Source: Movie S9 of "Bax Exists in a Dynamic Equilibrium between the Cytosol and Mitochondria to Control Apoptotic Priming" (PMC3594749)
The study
The authors use live spinning-disk confocal imaging to ask how the proapoptotic protein Bax is distributed between cytosol and mitochondria, and how adhesion-dependent survival signals (FAK, Akt) affect this.

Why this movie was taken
It tests the role of Akt in adherent mouse mammary epithelial cells (MECs; FSK-7 line). The single grey channel is GFP-Bax; brightness shows where the tagged Bax is. Three panels, one condition each: left, GFP-Bax alone; middle, GFP-Bax with kinase-dead Akt (myrAktK179M); right, GFP-Bax with constitutively active Akt (myrAkt). The method is FLIP (fluorescence loss in photobleaching): two regions overlapping cytosol and nucleus are bleached with a 488 nm laser to remove mobile cytosolic signal, then remaining signal elsewhere is followed. The methods give one image every 30 s; FLIP was followed for about 10 min in the paper's first FLIP figure. The file has 20 frames. No clock, scale bar or bleach regions are marked; whether the first frame precedes bleaching is not stated.

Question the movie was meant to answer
Does the state of Akt signalling affect how GFP-Bax signal is distributed and how it changes over time after bleaching?

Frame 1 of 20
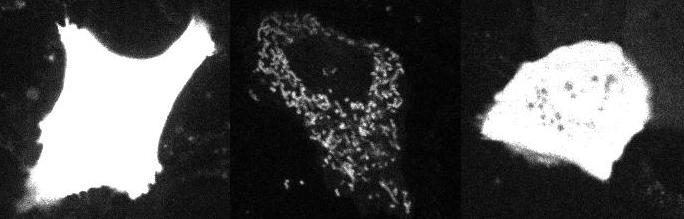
Bax is a proapoptotic protein that, in healthy adherent cells, is known from other work to shuttle between the cytosol and the outer mitochondrial membrane (PMC5020405). Retrotranslocation back to the cytosol keeps the mitochondrial pool small, and survival signalling from adhesion through FAK and Akt is thought to favour the cytosolic side. When Bax accumulates and activates on mitochondria, it can permeabilise the outer membrane and release cytochrome c. FLIP drains the freely diffusing GFP-Bax, including the nuclear pool; what persists elsewhere is bound, and its later loss reports how fast Bax leaves the mitochondria.

At the start, the cell with GFP-Bax alone and the cell with active Akt are filled with Bax out to their edges, as expected for a large soluble pool. The signal is saturated, so mitochondrial Bax could be hidden beneath it. Small dark spots in the active-Akt cell exclude Bax and are probably nucleoli and vesicles.

In the kinase-dead Akt cell, Bax instead marks short rods and dots packed around the nucleus, a mitochondrial pattern. A faint haze in the nucleus and lower tip shows that only a small soluble pool remains. This fits a shift toward mitochondria when Akt signalling is blocked, although different expression or display scaling could exaggerate it. The cell is spread, with no visible blebbing, so mitochondrial Bax here does not yet mean overt death.

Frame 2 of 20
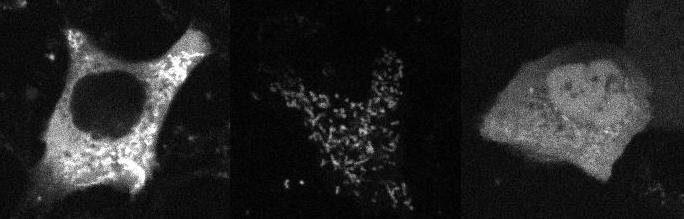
Bleaching has now drained much of the freely moving Bax, separating it from the bound pool, so frame 1 probably preceded most or all of the bleaching. In the GFP-Bax-alone cell, the soluble glare has fallen enough to expose bright clumps and threads, probably mitochondria, amid residual diffuse cytosolic Bax. Its nucleus is dark, probably because the laser hit it and the nuclear envelope slows refilling from the cytosol.

In the kinase-dead Akt cell, mitochondria around the upper side of the nucleus have lost nearly all their signal and the faint nuclear haze is gone. Such an abrupt, regional loss suggests direct bleaching rather than Bax release. Mitochondria farther down stay clearly labelled but are about a third dimmer, and those nearer the dark zone are dimmer still. Loss of overlying soluble Bax, a loosely bound fraction and scattered bleaching could each contribute; what survives is a bound pool.

The active-Akt cell has dimmed but stays mostly diffuse, with only faint speckles, so little bound Bax is evident yet. Its nucleus remains brighter than the cytosol, probably draining more slowly. Several dark spots inside this nucleus are probably nucleoli.

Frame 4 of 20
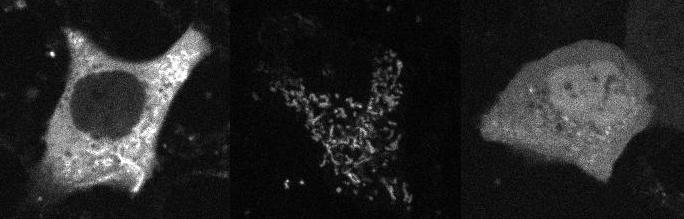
In the GFP-Bax-alone cell, labelled Bax is starting to come off the mitochondria, the direction expected of retrotranslocation. Over about a minute, the brightest clumps, below the nucleus and in the upper arm, fade toward the level of the surrounding cytosol, while finer threads still stand out. This need not be net loss: labelled Bax could be exchanging with bleached, dark Bax while the total bound stays constant. A slight focus shift may add to the fading, since some threads look thinner and sharper. The nucleus rises from about a tenth to a quarter of the level of the cytosol around it, so soluble Bax is slowly crossing the nuclear envelope and bleaching has probably paused or ended.

The kinase-dead Akt cell keeps Bax on its mitochondria as they shift and some appear more elongated. Its bleached mitochondria remain very faint, but so little soluble fluorescent Bax is present that they would stay dim even if exchange were fast.

In the active-Akt cell, soluble Bax is evening out. The dim cytosol beyond the nucleus, probably near a bleached region, has refilled, while the nucleus has moved closer to cytosolic brightness, supporting slower nuclear draining. Fine speckles persist around the lower side of the nucleus, suggesting only a small bound pool.

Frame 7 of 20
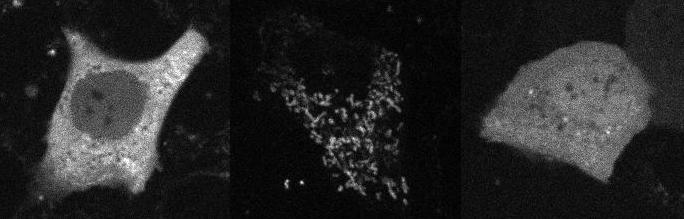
In the GFP-Bax-alone cell, labelled Bax comes off the mitochondria most visibly over this roughly 90 s. The threads and clumps fade step by step, leaving mostly patches below the nucleus and in the upper arm, either by net release or by exchange with dark Bax. The nucleus reaches about half the level of the surrounding cytosol and its nucleoli now stand out as excluded areas, so soluble Bax is still crossing the envelope.

With kinase-dead Akt, mitochondria move and rearrange without losing their Bax, supporting slow release, and those in the lower tip draw in toward the nucleus. The bleached mitochondria become slightly more visible, perhaps through a little new binding or mixing with labelled mitochondria. The unbleached ones also brighten slightly, so organelles moving into the imaging plane may contribute.

With active Akt, nuclear and cytosolic Bax have nearly equalised, erasing the nuclear outline. Much of the fine speckling below the nucleus has also faded, so this cell's small mitochondrial pool probably turns over too. The few bright speckles that remain could be a small stable pool or non-mitochondrial puncta.

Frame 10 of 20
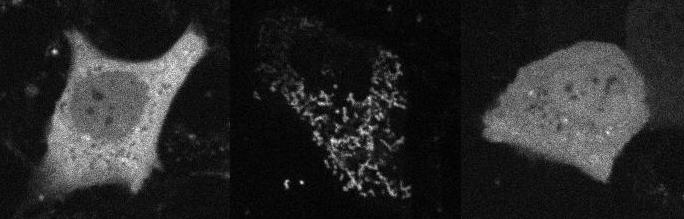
With GFP-Bax alone, the cell's remaining labelled mitochondrial Bax has almost merged with the soluble pool over these 90 s. The clumps below the nucleus and in the upper arm sink toward the cytosolic level, leaving a few small patches. This loss is slower than over the previous 90 s, probably because little releasable labelled Bax remains. The nucleus climbs to about two-thirds of the surrounding cytosol while that cytosol holds steady, consistent with soluble Bax still moving down its gradient across the nuclear envelope, perhaps resupplied by Bax leaving mitochondria.

The kinase-dead Akt cell's mitochondria bend and shift between frames without losing Bax signal; their labelled network is slightly brighter than at frame 7. That makes imaging bleach an unlikely sole cause of the fading in the first cell. Mitochondria in the lower tip draw in a little more. The bleached mitochondria gain a little but stay faint, as expected with so little soluble label to bind.

The active-Akt cell has reached near-steady state: Bax is nearly even across nucleus and cytosol, with the same few speckles persisting.

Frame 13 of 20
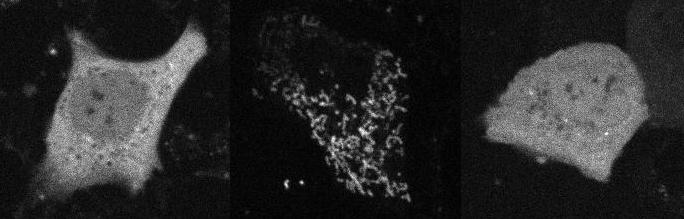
With GFP-Bax alone, the cell's mitochondria are close to a plateau: most labelled Bax has already left or exchanged, and the few faint patches below the nucleus and in the upper arm vary from frame to frame with little further loss. They may be a slower-releasing remnant, or mitochondria drifting through focus. Soluble Bax is still entering the nucleus, now at about three-quarters of the surrounding cytosol, so the envelope remains the slow step.

With kinase-dead Akt, mitochondria remodel into bent, branched and ring-like shapes without shedding their Bax into a large cytosolic pool. Motile organelles that keep their Bax fit tight binding. Signal from the unbleached network rises further, and the bleached mitochondria above the nucleus also become easier to see, with one short cluster standing out. Labelled Bax may be rebinding or spreading along joined membranes, but mitochondria gathering in the imaging plane could brighten both groups.

With active Akt, Bax stays evenly distributed and the same few speckles persist. A small bulge appears at this cell's lower margin in the latest frame, probably a ruffle or small bleb. The cell otherwise stays spread, so this alone does not indicate apoptosis.

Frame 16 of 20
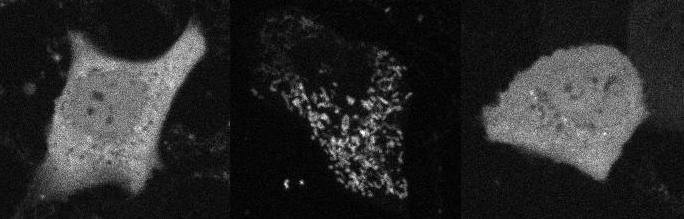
Bax has reached a near-steady distribution in all three cells over these roughly 90 s. With GFP-Bax alone, soluble Bax still creeps into the nucleus, whose contrast with the cytosol falls a little further. The faint patches beside the nucleus flicker without a clear trend, supporting a small residual bound or slowly exchanging pool.

The kinase-dead Akt cell's mitochondria keep their Bax while many come to look shorter, thicker and more clustered than the long threads of frame 13. This could be fragmentation, which accompanies Bax activation in other cells. It could also be mitochondria bunching or moving out of the plane, since the network softens together; specks on the coverslip stay sharp, so a shift of the whole focus is less likely. The bleached mitochondria are dim and nearly unchanged. This cell's outline can no longer be seen, but its mitochondria still occupy the same region.

With active Akt, Bax stays even and the speckles persist. The lower bulge lasted about a minute and was then withdrawn, while the upper-left margin became more scalloped and the footprint drew in slightly. A passing bleb or ruffle and slight edge retraction, in a cell that stays spread, are not signs of apoptosis on their own.

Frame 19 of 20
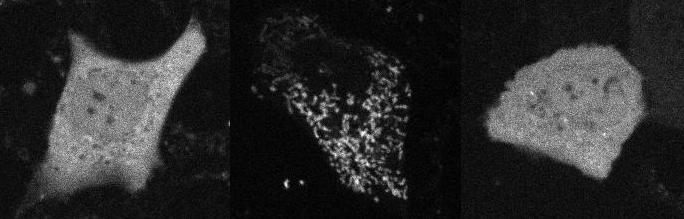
With kinase-dead Akt, the cell's mitochondria keep their Bax while continuing to rearrange. Over these 90 s they resolve again into distinct rods, bent threads and loops, with one elongated ring below the nucleus opening into a hook. The thicker look at frame 16 was therefore probably blur or overlap, but the pieces remain shorter and more crowded than at frame 13, so some fragmentation cannot be excluded. The bleached mitochondria above the nucleus now show distinct curved threads and are a little brighter, though still much dimmer than their neighbours. A stationary speck beside the cell brightens too, so this is weak evidence for new Bax binding. About nine minutes in, retention on the unbleached mitochondria still points to slow release, and they occupy the same region as before.

With GFP-Bax alone, the nucleus has almost matched the cytosol, at about nine-tenths of the level around it, and the residual mitochondrial patches barely stand out, leaving a largely soluble labelled pool. The active-Akt cell also keeps Bax even and its speckles few. Its left tip pulls in and blunts and its footprint shrinks slightly, probably ordinary edge retraction. Thus the contrast in Bax retention between conditions holds, in one cell each.

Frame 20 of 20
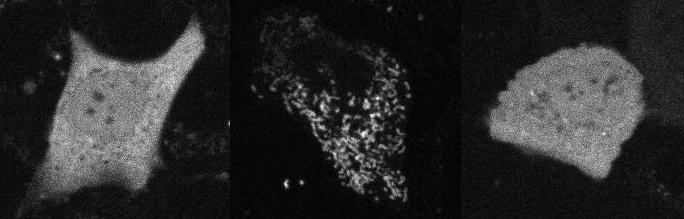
With kinase-dead Akt, the cell still holds Bax on its mitochondria at the end, about nine and a half minutes in. Over these 30 s the rods and loops bend and regroup without a clear overall loss of Bax, so the organelles move while their bound protein stays. The bleached mitochondria remain much dimmer than the rest; with little soluble labelled Bax available, this says little about exchange. Retention on the unbleached mitochondria is the stronger evidence for slow release.

The other two cells keep Bax diffuse. The active-Akt cell's upper-left edge is slightly more scalloped, with no sign of collapse.

Together, the cells fit Akt activity favouring Bax release from mitochondria. In other cells, Akt is reported to phosphorylate Bax at Ser184, and Bax that cannot be phosphorylated there is more mitochondrial and retrotranslocates slowly (PMC9892840). Akt could also act through other Bcl-2 family proteins; this movie cannot separate these routes.

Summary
Bax is held in check by shuttling between the cytosol and mitochondria, and FLIP strips away soluble label to expose what is bound. At 0 min, Bax fills the GFP-Bax-alone and active-Akt cells, with saturated signal, but already decorates mitochondria in the kinase-dead Akt cell. Bleaching drains much of the soluble Bax by 0.5 min.

With GFP-Bax alone, labelled mitochondria appear by 0.5 min, fade most between about 1.5 and 3 min, and leave small residual patches by about 4.5 min. Bax is either leaving or exchanging with bleached molecules. Soluble Bax refills the nucleus, nearly matching the surrounding cytosol by 9 min.

With kinase-dead Akt, unbleached mitochondria dim by about a third at the bleach, then move, reshape and keep their Bax to 9.5 min; their signal even climbs back. Bleached mitochondria above the nucleus regain some signal but stay much dimmer.

With active Akt, Bax stays diffuse and nearly equalises between nucleus and cytosol by about 3 min. Much of its faint perinuclear speckling fades over the same time, leaving a few persistent speckles. Its footprint draws in by about 8% between 3 and 9.5 min. No cell shows overt death.

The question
Partly. Akt state goes with a clear difference in Bax distribution: mitochondrial with kinase-dead Akt, almost wholly diffuse with active Akt, and mixed with GFP-Bax alone (frames 1, 2 and 4). It also goes with a difference over time: labelled mitochondrial Bax fades with GFP-Bax alone between frames 2 and 10, but persists with kinase-dead Akt through frame 20. This fits Akt signalling promoting Bax release. The active-Akt cell's visible bound Bax also fades but is too faint to give a release rate. One cell per condition, differing Bax levels, unknown bleach regions and display scaling, and movement through the imaging plane prevent rates or a firm causal conclusion.

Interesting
First, in the kinase-dead Akt cell both mitochondrial groups brighten after the bleach: unbleached ones by about 40% per mitochondrion-covered area by frame 19, bleached ones from almost nothing. Labelled Bax may rebind, spread along connected outer membranes, or arrive with moving mitochondria. Two specks outside the cell also dim and then brighten, so part of the gain is probably optical; bleached GFP can also partly revert (PMC4169462), usually faster than this. I am sure of the gain, unsure of its cause. Photobleaching single mitochondria, with and without blocking fusion, and with a second mitochondrial marker, would help.

Second, this cell carries mitochondrial Bax for 9.5 min while its mitochondria keep moving over much the same area. Bax may be bound but not fully activated. The cell edge cannot be seen after the bleach, and the mitochondria end shorter and more crowded than at 6 min, so subtle shrinkage or fragmentation is not excluded. Imaging cytochrome c release and a membrane marker, then staining with an active-conformation Bax antibody or following survival for longer, would test it.

Third, the nucleus equilibrates over many minutes with GFP-Bax alone, but sooner with active Akt. Bleach placement probably explains much of this; altered nuclear transport is speculative. Matched nuclear bleaching, with free GFP as a control, would distinguish them.

